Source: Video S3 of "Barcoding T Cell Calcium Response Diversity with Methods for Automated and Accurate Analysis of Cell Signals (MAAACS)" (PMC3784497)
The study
The authors load T cells with a fluorescent calcium dye, film them by confocal microscopy under different stimuli, and use their own software to track each cell and measure its calcium signal.

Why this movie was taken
It illustrates one image-processing step before tracking; it is the raw recording (Video S1) after a median filter to reduce detector noise. Mouse 3A9 T cell hybridomas, specific for a hen egg lysozyme (HEL) peptide, were loaded with BD PBX (brighter when cytosolic calcium rises) and seeded on COS-7 cells expressing the MHC class II molecule I-Ak fused to that peptide. Only the T cells were loaded with dye. No inhibitor is mentioned on the label. Colours are arbitrary pseudo-colours for fluorescence intensity, apparently blue low to red high. Single panel after a title card; 37°C; one image every 7 s, 300 images, clock in min:s, ending at 34:53. The field is probably 225 µm wide and the scale bar probably 20 µm (not stated for this file).

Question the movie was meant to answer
How do the calcium signal and position of individual T cells behave over time on these antigen-presenting cells?

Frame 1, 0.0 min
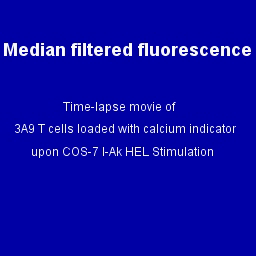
The system is a two-cell conversation: 3A9 T cell hybridomas, whose T cell receptor recognises a hen egg lysozyme peptide, settle onto adherent COS-7 cells that display that peptide fused to I-Ak. COS-7 cells are fibroblast-like and not professional antigen-presenting cells, so the peptide–MHC they have been made to express should be the main activating cue.

From other work, receptor engagement activates Lck and ZAP-70, and then PLCγ1, which makes IP3. IP3 releases calcium from the endoplasmic reticulum; STIM proteins sense the emptied store and open Orai channels in the plasma membrane, sustaining the rise. Calcineurin then sends NFAT to the nucleus to drive genes such as IL-2. Pumps oppose the influx, so a cell may spike, oscillate or hold a plateau. Calcium elevation also commonly slows T cells, which would prolong contact.

BD PBX in the T cells will report cytosolic calcium cell by cell, while the unloaded COS-7 cells should stay dark. The experiment asks when each T cell responds, for how long, and whether it moves meanwhile.

This frame is only the title card, naming the cells and stimulus; no cell is visible, so resting calcium, contact and motility cannot yet be judged.

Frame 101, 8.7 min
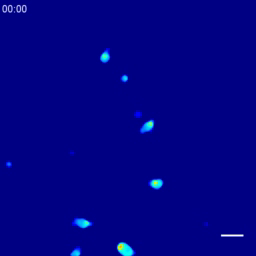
The T cells are at the start of their recorded encounter: the clock reads 00:00, so no response has yet been followed. Several have already left the round shape of a suspended cell. They are elongated or drawn into a tapered end, which suggests that they have attached to the COS-7 layer and begun to polarise, with the narrow end possibly a trailing uropod. Direction of travel cannot be known until they move.

BD PBX signal is mostly low to intermediate and uneven between cells, probably a mix of resting calcium and early responses. This dye is not ratiometric, so loading, cell thickness and focus also set brightness; each cell must be judged against its own later signal. The hot patches within some cells could likewise be thicker cytoplasm or dye trapped in organelles rather than local calcium. The small, dim round spots may be cells still settling into the focal plane, or fragments. The COS-7 cells are dark, as expected, so contacts must be inferred.

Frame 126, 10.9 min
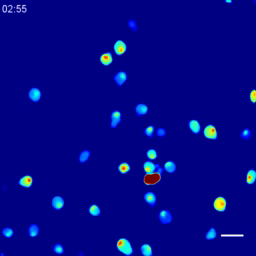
One T cell has fired. It had stayed within a few micrometres of its starting place at low to intermediate BD PBX signal, brightened at 02:34 and was saturated across its whole body by 02:41, a rise of about 14 s. Such an abrupt jump after a delay suggests receptor signalling crossing a threshold, probably with store release followed by Orai influx; saturation hides the true peak. In the same seconds (02:27–02:34) new cells come into focus close beside it, so a mechanical nudge or a signal from a landing neighbour is a second possible trigger. Immediate neighbours, apparently touching it, stay far lower, so the response itself does not spread.

Meanwhile more T cells settle: roughly nine profiles become more than thirty, and several of the dim spots have grown into full cell bodies, favouring settling over fragments. Cells therefore start contact at different times, and some brightening is just entry into focus. Two cells at the field edge appeared bright and then dimmed, possibly brief transients. Another cell crawled about 14 µm while changing shape without a large rise, so attachment and motility alone do not trigger the surge.

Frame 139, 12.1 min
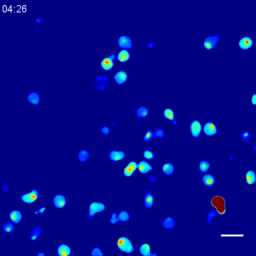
The T cells now show contrasting calcium responses, one sustained and others brief. A round cell already at elevated BD PBX signal climbs to saturation between 02:55 and 03:09 and stays at or near it through 04:26, barely moving and extruding a small lobe. Held for well over a minute, this plateau probably reflects Orai influx outpacing the pumps; the staying put fits a calcium stop signal, although many low-calcium cells are equally still.

The first responder does the opposite: it is still saturated at 03:09, then by 03:30 has shrunk to a two-lobed remnant that fades below its neighbours' resting level. Two other cells flash only briefly, one at 03:30–03:44 and one as a small bead at 03:51–03:58, before leaving dim spots. A cell that only clears its calcium should dim while keeping its outline, so these shrinking bodies may have left the focal plane, or ruptured and lost dye. That weakens my earlier confidence that the first surge was receptor signalling.

Settling continues, to roughly forty-five profiles, most still unsaturated.

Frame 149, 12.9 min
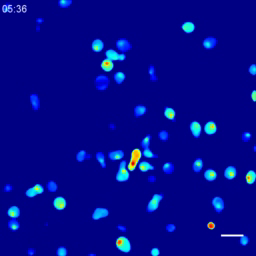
The T cells are both raising and clearing calcium. One round cell completes a whole spike: its BD PBX signal jumps from a modest level to saturation between 04:26 and 04:40, holds until about 05:15, then falls to near its starting level by 05:36. It stays round and in place, so dye loss is unlikely. The rapid rise fits store release plus Orai influx, and the slower fall fits pumps catching up as influx wanes, though neither route is measured here.

The cell I called sustained also falls, from about 04:47, so its response was a long transient of roughly 100 s. By 05:22 it has dropped to less than half the level it had before the surge, while its outline stays about the same size. That looks like a real undershoot, perhaps because calcium pumps stay active after influx stops. It stays put after dimming, so high calcium is not needed to hold it there.

A small neighbour of that cell saturates at 04:47 and then contracts to a bright bead; a shared COS-7 contact, coincidence or cell damage could explain this. A central cell instead brightens gradually while stretching to about 20 µm, so responses differ in kinetics as well as timing.

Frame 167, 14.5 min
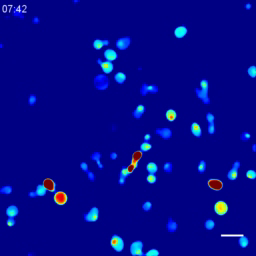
The T cells are firing repeatedly as well as once. The round cell that held the first long plateau sits dim but intact for about a minute, then jumps back to saturation between 06:11 and 06:25 and fades slowly, its second surge starting about 200 s after the first. The round cell that completed a single spike also dims to about half its pre-spike level by 06:04, keeps its outline, and surges again at 07:35. Both therefore cleared calcium without losing dye or responsiveness.

The central elongated cell climbs from high BD PBX signal to saturation by 06:18, dips at 06:32–06:39 and saturates again by 06:46, its calcium probably fluctuating on a raised plateau. The bead I thought might be damaged dims and brightens again at 07:00, so if it is the same cell, it survived. A faint spot near the centre flares into a full cell body from 06:25 to 07:07 and is faint again by 07:28 without moving, leaving focus change, dye loss or deep clearance possible.

A neighbour of the re-firing round cell and a third, distant cell surge with it at 07:35–07:42. A cell touching the pair stays low, favouring individual triggering or coincidence over a spreading signal.

One low-calcium cell travels about 40 µm between 05:36 and 07:00, around 30 µm per minute, fast enough that it may have been carried, then halts and spreads without a surge. Arrest evidently does not require a large calcium rise.

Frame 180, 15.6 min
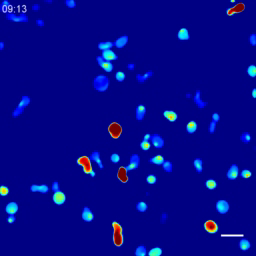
The T cells are now showing repetitive calcium signalling. The distant oval cell that surged earlier loses its BD PBX signal between 07:56 and 08:24, saturates again at 08:45, and is falling by 08:59. Intact and in place throughout, with surges about 63 s apart, it probably refilled its stores at least partly between pulses while antigen signalling continued.

The central elongated cell instead ends its plateau, dropping sharply from 08:10 to 08:24 while keeping its shape. Its touching neighbour saturates only by 08:59, so a passed-on signal cannot be excluded, but the delay and the quiet adjoining cells still favour independent triggering.

The faint spot that flared near the centre at 06:25 reappears in the same place, enlarges from 08:10 and saturates by 08:59 as a bigger body. It is probably the same cell firing again about two and a half minutes later, having spread further into the focal plane. Another cell spikes for under a minute, from 08:17, and regains the same hot patch afterwards, which suggests thicker cytoplasm or trapped dye rather than a calcium trigger site.

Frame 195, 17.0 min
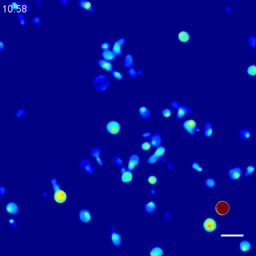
Most of the T cells that were firing are now clearing their calcium, while fresh, mostly brief spikes begin elsewhere. The large central cell's BD PBX signal declines gradually from saturation after about 09:34 to an intermediate level by 10:44, and the cell rounds up in place. That decline fits pumps slowly overtaking waning influx. Another cell is saturated only around 10:02 and back near its earlier level by about 10:30. So short a pulse could be mainly store release with little sustained Orai entry, though the movie cannot separate the two.

A low-calcium cell beside an already saturated one surges between 09:34 and 09:48 as the two appear to make contact, and both have fallen by 10:44. This makes local coupling or a shared COS-7 contact more plausible, but a third touching cell stays low throughout, arguing against general spread.

The round cell that plateaued from 03:09 and surged again at 06:25 now saturates for a third time, from 10:16, and still is at 10:58. Its surges begin 200–230 s apart and it has hardly moved, a slow, regular cycle beside neighbours that spike for seconds. It is now fully round, so a surge does not require an elongated, polarised shape.

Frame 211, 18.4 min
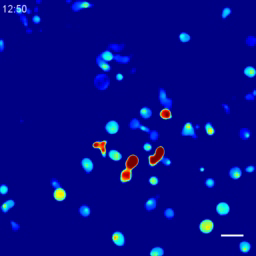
The T cells enter their busiest firing yet, with a staggered cluster of surges in the centre and up to seven cells saturated at once by 12:22. One cell's BD PBX signal jumps by 11:33, an oval neighbour saturates by 11:40, a large oval cell by 12:01, a dumbbell-shaped one by 12:15, an elongated cell by 12:22, and the large oval's touching partner nears saturation by 12:43. Such crowding makes a shared COS-7 surface or a released signal such as ATP more plausible than my earlier notes allowed. Independent triggering still fits, because the order does not follow distance, a small round cell among them stays low, and cells at the field edges also spike.

Recovery varies too. The slow-cycling round cell, saturated since 10:16, declines gradually to an intermediate level by 12:43. A cell in the upper cluster instead saturates at 11:19–11:40 and is nearly invisible from 12:22, which could be calcium driven below rest or a shift out of focus. The dumbbell cell becomes three-armed while saturated, so high calcium does not freeze its cytoskeleton.

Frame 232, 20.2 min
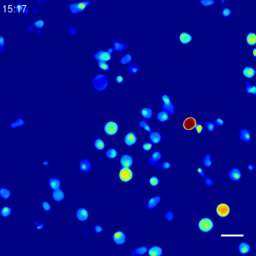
The T cells' central firing cluster breaks up, and its members recover at different rates. The elongated cell spikes again: its BD PBX signal is low by 13:18, saturated from 13:46 and near its lower level by 14:56. Its surges begin about 84 s apart, probably long enough for pumps to clear calcium and stores to refill. The large oval cell declines gradually from 13:39 to 14:28, while its touching partner stays high for about a minute longer, so contact does not equalise their calcium.

Between 13:18 and 13:39, other cells far apart surge almost together, with quiet cells between them. That argues against a travelling wave from the cluster, though coincidence and a common disturbance both remain possible. Among them, a lower oval cell recovers by 14:28, whereas the slow-cycling round cell, on its fourth surge about 200 s after its third, stays high beyond 15:00. The upper-cluster cell that had almost vanished is bright again in place by 13:18, so it had not lost its dye.

A triangular cell that had been quiet saturates by 14:56 and rounds up, perhaps through cortical contraction; a tiny adjoining body brightens too, possibly its own extension. The three-armed cell instead rounds after its calcium falls, so rounding is not tied to one calcium phase.

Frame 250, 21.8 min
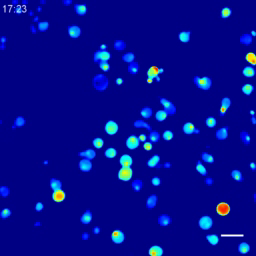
The T cells keep firing asynchronously, and one now holds high calcium for minutes. The slow-cycling round cell, elevated since 13:32, no longer returns to rest: its BD PBX signal slackens by 15:59 and climbs again from 16:34 to a new peak near 17:16. Its roughly 200 s rhythm continues on a raised floor, probably because continuing Orai influx keeps the pumps from resetting it.

The formerly triangular cell stays saturated from 14:56 to 16:27, then clears over about a minute. Its small adjoining body fades with it, supporting my guess that it is an extension sharing the same cytoplasm. Another cell spikes at 15:38 and again at 16:48 with a low phase between, a repeater at a roughly 70 s interval. Two touching cells respond separately: one surges only around 15:38, while its partner, the round cell that first spiked at 04:40, ramps up from 16:41, so contact still does not synchronise them.

Newcomers keep arriving. One first shows as scattered bright spots, then as a lobed body with short arms by 17:23, probably landing protrusions first, though blebbing or damage could look similar.

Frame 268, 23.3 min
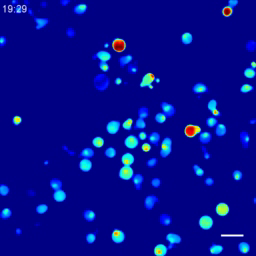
The T cells reach a denser round of asynchronous firing, with about seven saturated at 18:33, and one repeats faster than those I had timed. A tapered central cell's BD PBX signal saturates at 18:05, is low by 18:33, saturates again at 19:01 and is low by 19:29. Surges that begin about 56 s apart show that pumps can clear its calcium, and stores probably partly refill, in under a minute. Its touching neighbour stays low, and another nearby cell peaks at 18:33–18:40, between these surges, so the group has no common rhythm.

Three well-separated cells are high together at 18:05 and others follow far apart, fitting coincidence better than a travelling wave. The slow-cycling round cell declines over two minutes to its lowest level since 13:32 but remains raised, as if Orai influx is waning slowly against the pumps.

The lobed newcomer draws its body into a pear shape and keeps its hot patch, making landing and remodelling somewhat likelier than damage, although small spots persist beside it.

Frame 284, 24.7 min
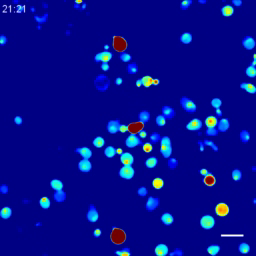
The T cells reach a new crest of firing that is dispersed rather than spreading. Between 20:46 and 21:00 eight well-raised or saturated cells are scattered across the field among quiet ones, so independent triggering still fits, though a common disturbance remains possible.

A round upper cell collapses from saturation to low BD PBX signal between 19:29 and 19:50, then saturates again by 21:21. It is intact, so it probably pumped out calcium and partly refilled its stores in under two minutes. A tailed lower cell spikes between 20:25 and 21:21, rounding up as it peaks, while a pear-shaped cell declines gradually over about a minute, as if its influx wanes slowly.

In the centre, an elongated cell meets a neighbour that brightened at 20:25, then saturates by 21:00 as that neighbour dims. Local coupling is possible, but other adjoining cells stay low.

The lobed newcomer becomes a round body with beaded ends, which makes blebbing or damage likelier than I last judged.

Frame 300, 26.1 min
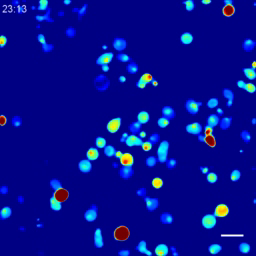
The T cells are running several independent spike cycles, with recovery and re-firing now visible in the same cell. A large round lower cell holds saturated BD PBX signal until about 22:10, clears within half a minute, undershoots to about half its earlier level by 22:38 and is saturated again by 23:06, so its pumps reset calcium without ending its responsiveness. A round cell farther toward the centre instead dips and rises to an unsaturated peak around 22:38–22:52, probably balancing weaker release or influx against clearance.

The central elongated cell collapses within 21 s. The neighbour that had brightened at 20:25 then brightens again from 22:03 and becomes pear-shaped, peaking at about 22:45. Delayed coupling is possible, but other neighbours stay low, and this neighbour's own two-minute rhythm could explain the timing.

A faint branched profile fills out into a spindle, probably by settling or spreading, then surges abruptly between 22:38 and 22:52 with an adjoining small body. That body begins fading first, so the two are probably separate cells, or joined only by a narrow neck. The lobed newcomer keeps its signal while reshaping, arguing against outright rupture.

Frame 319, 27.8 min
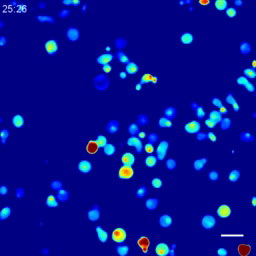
The T cells reach their busiest moment so far, with about eight saturated together at 23:20, and they pair calcium surges with varied recovery and changes of shape. A dumbbell-shaped upper cell saturates its BD PBX signal by 23:34. Its neck narrows, its smaller lobe shrinks without moving and is gone by 24:23, and the main lobe, slightly larger, stays saturated as one compact body. The small lobe may have drained through the neck, been shed or left focus; actomyosin constriction is a guess. A branched lower cell also becomes compact while saturated from 24:02 onward.

A cell in the central cluster spikes at 23:20, is low by 23:55 and saturates again at 24:51, another repeater at about 90 s. The large round lower cell instead declines gradually after 23:55. A central cell peaks at 24:02–24:16, then falls slowly to a raised plateau, probably Orai influx balanced against pumps.

Two nearby cells surge together by 24:37 while a cell touching one stays low. They also fall almost in step, both low by about 25:19, so a shared trigger is plausible here, although the first then dims below its starting level. The spindle and its small companion now sit apart, supporting two separate cells.

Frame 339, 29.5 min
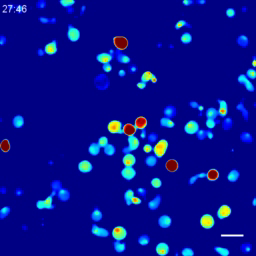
The T cells keep cycling through brief calcium spikes, with neighbours holding separate rhythms. One upper cell's BD PBX signal peaks at 26:08, is back to its earlier level by 26:43 and saturates again at 26:57. With onsets about 56 s apart, as brief as any I have timed, it suggests only partial store emptying. By 27:39 it has dimmed below its starting level with its small hot patch still in place, so pump undershoot or a shift of focus is possible.

The central elongated cell spikes around 26:08, clears by 26:57 and rises again by 27:46, keeping its shape. Among three close central cells, one declines slowly after 26:43, its fourth peak at a spacing of about two minutes; another saturates at 26:29 and 27:46 with a low phase between, and the third joins only by 27:25. Crowding may share a stimulus, but kinetics remain each cell's own.

A crawling low-calcium cell stretches a thin process to a round neighbour, which starts to brighten as the tip arrives, at 27:25–27:32, and saturates by 27:46. Contact could have triggered it, but an isolated round cell and a dim upper cell also surge abruptly, so coincidence remains plausible.

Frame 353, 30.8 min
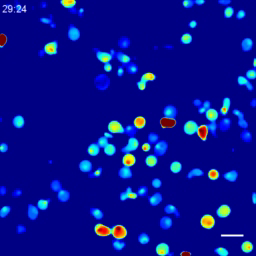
The T cells show a deep, reversible loss of signal after a spike. An isolated round cell falls from saturated BD PBX signal at 27:53 to almost invisible by 28:42, well below the dim level it had before the spike, then regains an ordinary level by 29:24. A central cell dims too, to slightly below where it started, and is already firing again. In T cells generally, plasma-membrane calcium pumps stay activated after a rise and can drive calcium below rest, which probably happens here. The isolated cell's outline keeps nearly the same size while it dims, which argues against a simple shift out of focus, though it does not exclude one.

The round cell touched by a thin process recovers by 28:49, then rises again by 29:24 after the process has withdrawn, so ongoing contact is not needed for re-firing.

On one side of the centre, three nearby cells peak in turn, at 28:49, 29:10 and 29:24, and two touching lower cells also rise in sequence. Local coupling or a shared stimulus is possible, but a round cell touching the second of the three stays low.

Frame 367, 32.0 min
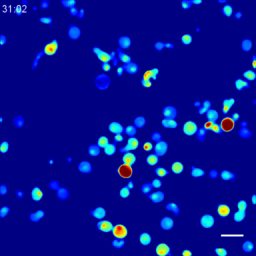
The T cells stay responsive late in the recording, firing and resetting while touching cells keep their own timing. In a central pair, the upper cell's BD PBX signal peaks around 29:38–29:52 and fades by 30:13; only then does its partner surge, saturating by 30:27 and holding through 31:02 while the upper cell stays lower. Direct calcium flow should have raised the partner during the first peak, so independent triggering or a delayed signal fits better.

A right-hand cell saturates by 29:59, is low by 30:48 and saturates again by 31:02, about 56 s between onsets, probably after clearing calcium and partly refilling its stores. Far from it, an upper-left cell completes a spike by 30:48, and a lower-left cell shoots from a low state to saturation at 30:20 and is down again by 31:02.

The isolated round cell that nearly vanished after its spike does so again: it falls from its ordinary level at 29:24 to very dim by 29:52 and is back to a new peak near 30:55, in place and with its outline kept. It had not saturated this time, so the dips look like the troughs of a cycle of about 90 s rather than only the aftermath of a full surge. Dye loss is therefore unlikely; slow defocus remains possible.

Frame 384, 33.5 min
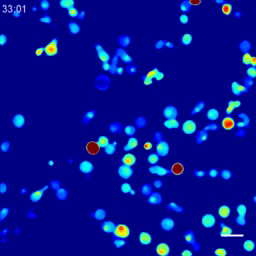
The T cells show deep troughs giving way to renewed firing. The isolated round cell drops from intermediate BD PBX signal at 31:02 to almost invisible by 31:37, makes a small rise at 32:26 and is saturated at 33:01. That surge comes sooner than its roughly 90 s cycle predicts, and an elongated neighbour stretches to it in the seconds before, so contact may have helped. Because it dims and recovers in place and can still fire, dye loss is unlikely. The right-hand round cell also sinks to nearly invisible after its surge, from 31:44 to 32:26, and then recovers.

Clearance speed varies widely. A lower cell saturates at 32:40 and is low by 33:01, whereas the partner in the central pair wavers at high calcium past 31:58 before declining gradually, probably as Orai influx wanes; the upper cell touching it barely changes. Two upper cells saturate together at 31:23, yet one resets within 21 s and the other by 32:19. To the left of the pair, a cell peaks at 31:37 and 32:40, another fast repeater at about 63 s.

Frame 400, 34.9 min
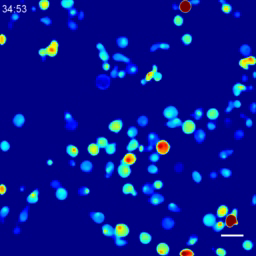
The T cells are still firing, resetting and re-firing when the recording ends, so the antigen stimulus has not led to shutdown or synchrony in about 35 min. The isolated round cell that dipped and recovered before now stays near saturation in BD PBX signal to 33:22, declines, and is almost invisible by 34:53. A right-hand round cell also goes from high to very dim, as it did after its previous surge. Repeated undershoots in place favour lingering pump activity over chance defocus.

A left-of-centre cell falls from saturation to low signal by 33:43 and is rising again by 34:53, while its touching neighbours barely change. In a central touching pair, the lower cell peaks around 33:36–33:57 and the upper only at 34:53, again arguing against direct calcium flow.

A lower dumbbell-shaped cell saturates in both lobes by 34:18, so they probably share cytoplasm. Its saturated body then shortens from about 20 to 12 µm by 34:53, perhaps by actomyosin contraction, though a dim remnant still marks where one lobe was. Other cells spike for under a minute or stay quiet: each T cell largely keeps its own rhythm.

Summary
3A9 T cells settle on COS-7 cells that display HEL peptide on I-Ak and answer with pulses of cytosolic calcium, reported by BD PBX. Receptor signalling probably releases stored calcium and opens Orai channels, while pumps restore rest. The movie shows the calcium but not these molecules; in Jurkat T cells both store release and Orai-type channels oscillate, the channels contributing most [PMC10641176].

At 00:00 about nine T cells are visible; by 34:53 there are more than seventy. The first clear surge comes at 02:34–02:41. From about 6 min onward, two to five cells on average are saturated at any moment, with a central cluster surging in turn from 11:33 to 12:43 and about eight cells saturated together at 23:20. Many cells fire more than once. The fastest repeat about every minute, others every 90 s to 2 min, and one round cell surges at 03:02, 06:25, 10:16 and 13:32, then cycles on a raised floor without returning to rest. Others stay low. Firing continues at the end, so signalling has neither shut down nor synchronised. Asynchronous oscillations of varied frequency are also typical of T cells stimulated through the receptor by antibody [PMC5747524].

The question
The movie answers it partly. It clearly shows that each T cell has its own delay, pulse length and recovery: one full spike at 04:26–05:36, repeats 56 s apart at 18:05 and 19:01, and the slow cycle of about 200 s. Most cells stay close to where they settled, while a few crawl or are carried, including one low-calcium cell that travels about 40 µm by 07:00 and halts without surging. Arrest therefore does not require a large rise.

Saturation hides peak size, single-wavelength dye mixes calcium with loading and focus, and COS-7 contacts are invisible. Without antigen-free COS-7 cells, the movie cannot show that peptide causes the firing; T cells can also signal without specific antigen [PMC5747518], and in one study about a third of unconjugated T cells oscillated [PMC7084896].

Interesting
Some T cells dim below their ordinary level after a spike, then recover and fire again. The slow-cycling cell falls to less than half its earlier level at 05:22, and an isolated round cell repeatedly sinks almost to invisibility between peaks (28:42, 29:59, 31:37, 34:53). Their outlines keep nearly the same size, which argues against simple defocus. Lingering calcium-pump activity could do this and might set a refractory period. I am moderately confident. A ratiometric dye, z-stacks and pump inhibition would test it.

Some T cells become compact while calcium is high: the lower dumbbell shortens from about 20 to 12 µm (34:18–34:53), and the upper one constricts at its neck and loses its small lobe (23:34–24:23). Calcium may drive actomyosin contraction. My confidence is low, because the small lobe may have been shed or left focus, and another cell grew a third arm while saturated and rounded only after its calcium fell. Imaging myosin with calcium, with and without blebbistatin or calcium buffering, would help.

Hot patches persist in some T cells for much of the recording; the one in a round cell near the lower edge is visible at 07:42, 17:23, 25:26 and 34:53. Its brightness falls and rises with the rest of the cell, so it is not simply a fixed store of trapped dye; thicker cytoplasm, or extra dye that still senses calcium, fits better. Either would bias whole-cell measurements. I am fairly confident of the persistence, less of the cause. Organelle markers and a cytosolic genetic calcium sensor would test it.

